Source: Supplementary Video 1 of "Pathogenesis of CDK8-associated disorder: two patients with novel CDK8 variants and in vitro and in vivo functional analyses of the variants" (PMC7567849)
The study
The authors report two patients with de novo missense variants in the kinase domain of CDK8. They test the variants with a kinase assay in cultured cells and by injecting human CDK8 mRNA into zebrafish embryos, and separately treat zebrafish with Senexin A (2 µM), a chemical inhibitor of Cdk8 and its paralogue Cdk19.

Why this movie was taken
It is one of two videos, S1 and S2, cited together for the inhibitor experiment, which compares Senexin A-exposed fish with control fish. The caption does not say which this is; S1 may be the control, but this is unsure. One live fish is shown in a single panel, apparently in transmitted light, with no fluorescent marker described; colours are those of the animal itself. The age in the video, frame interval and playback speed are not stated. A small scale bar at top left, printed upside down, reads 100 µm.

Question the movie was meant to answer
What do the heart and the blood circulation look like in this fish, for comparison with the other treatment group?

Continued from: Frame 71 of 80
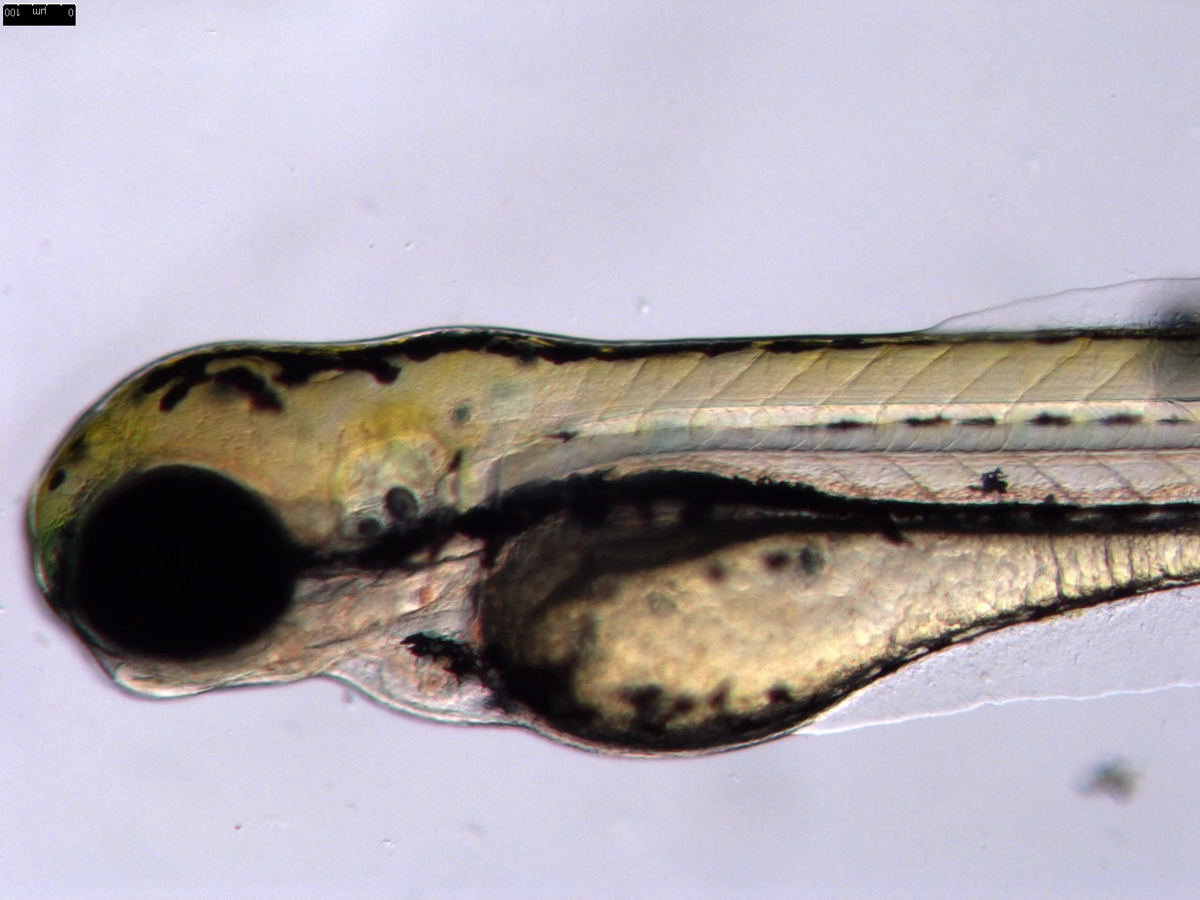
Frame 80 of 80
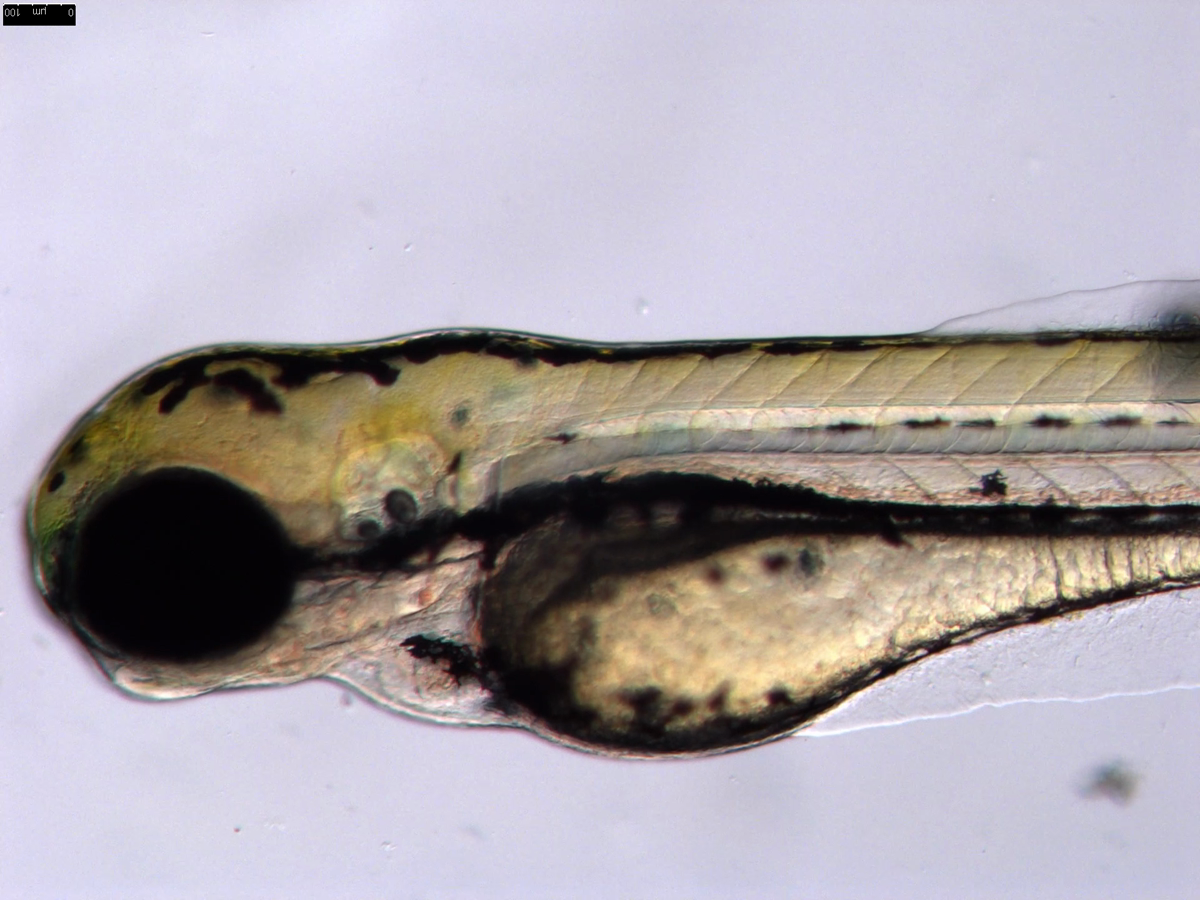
The heart fills and ejects twice more, and the movie ends as the ventricle empties. The ventricle is full at frames 73 to 74 and 78, and a dense pool beside the yolk at frame 77 passes forward one frame before the second filling. Across the movie this order has repeated in 18 beat intervals of about 4.3 frames, with little variation in timing or filled size, so pacemaker, conduction and filling are all steady. The compact pool is probably atrial throughout.

The circulation is pulsatile in the artery and smoother in the vein, as expected. Over many beats, red cells in the dorsal aorta move too fast to follow while the ventricle ejects, then slow from about 50 to 30 µm per frame during refilling. The cardinal vein returns cells headward at about 34 µm per frame with only slight pulsation. Cells move through all ten intersegmental vessels in view, and through vessels of the head and over the yolk. With no pericardial swelling, this is an effective circulation, which suits a control fish but does not exclude a mildly affected treated one.

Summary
This zebrafish larva's two-chambered heart beats regularly through all 80 frames and drives blood around the body. Normally, pacemaker cells at the inflow trigger the atrium and then the ventricle; calcium entry makes cardiomyocytes shorten, and valves direct blood toward the gill arches. Haemoglobin makes the moving blood visible here. A dense pool, probably the atrium, builds up beside the yolk while the ventricle is empty (frames 21, 51), then clears as the ventricle floods (frames 1, 31, 61); the ventricle then ejects (frames 11, 41, 71). This repeats every 4.3 frames with steady timing and filled size. In the trunk, red cells move tailward in the dorsal aorta, too fast to follow during ejection and slowing to about 30 µm per frame as the ventricle refills. They return headward in the posterior cardinal vein at about 34 µm per frame, roughly 145 µm per heartbeat. The pericardium does not visibly swell.

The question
The movie answers this well, except for speeds in seconds. The heart contracts in the order atrium then ventricle, without arrest, dropped beats, dilation or visible pericardial oedema. Blood circulates through the aorta, the cardinal vein, all ten intersegmental vessels in view, and vessels of the head and yolk. The frame interval is not given, so heart rate is only known as one beat per 4.3 frames.

The companion video supports reading this fish as the control. The fish there has a strongly swollen pericardium, a thin, pale heart and red blood lying against the underside of the yolk. Its heart still beats regularly, every 3.9 frames, and its aorta and vein still flow, but venous cells advance only about 105 µm per beat and fewer intersegmental vessels show moving cells. That is probably the Senexin A fish, though neither video is labelled and each shows one animal.

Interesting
One intersegmental vessel above the front of the yolk carries a slow train of red cells down from the back, clearest from about frame 18 to 34, while its neighbours carry faster, scattered cells. It is probably a venous segment with low flow, perhaps newly connected. Confidence is high in the motion, moderate in the identity; a reporter separating arterial from venous endothelium would test it.

The reddish patch behind the throat persists in frames 1 to 80 without a clear pulse matching the heart. It may be an arch artery, a vein or pooled red cells. Confidence in the patch is moderate, in its identity low; a vessel reporter with red-cell tracking would show whether blood moves there.

Melanophores and yellow pigment, probably xanthophores, are plentiful, although the lower jaw remains short. Pigment cells and much of the jaw derive from neural crest, so gross loss of the pigment lineage is unlikely, and the jaw probably reflects age. Confidence is moderate for pigment, low for jaw; staged siblings with cartilage staining and a sox10 reporter would test it.

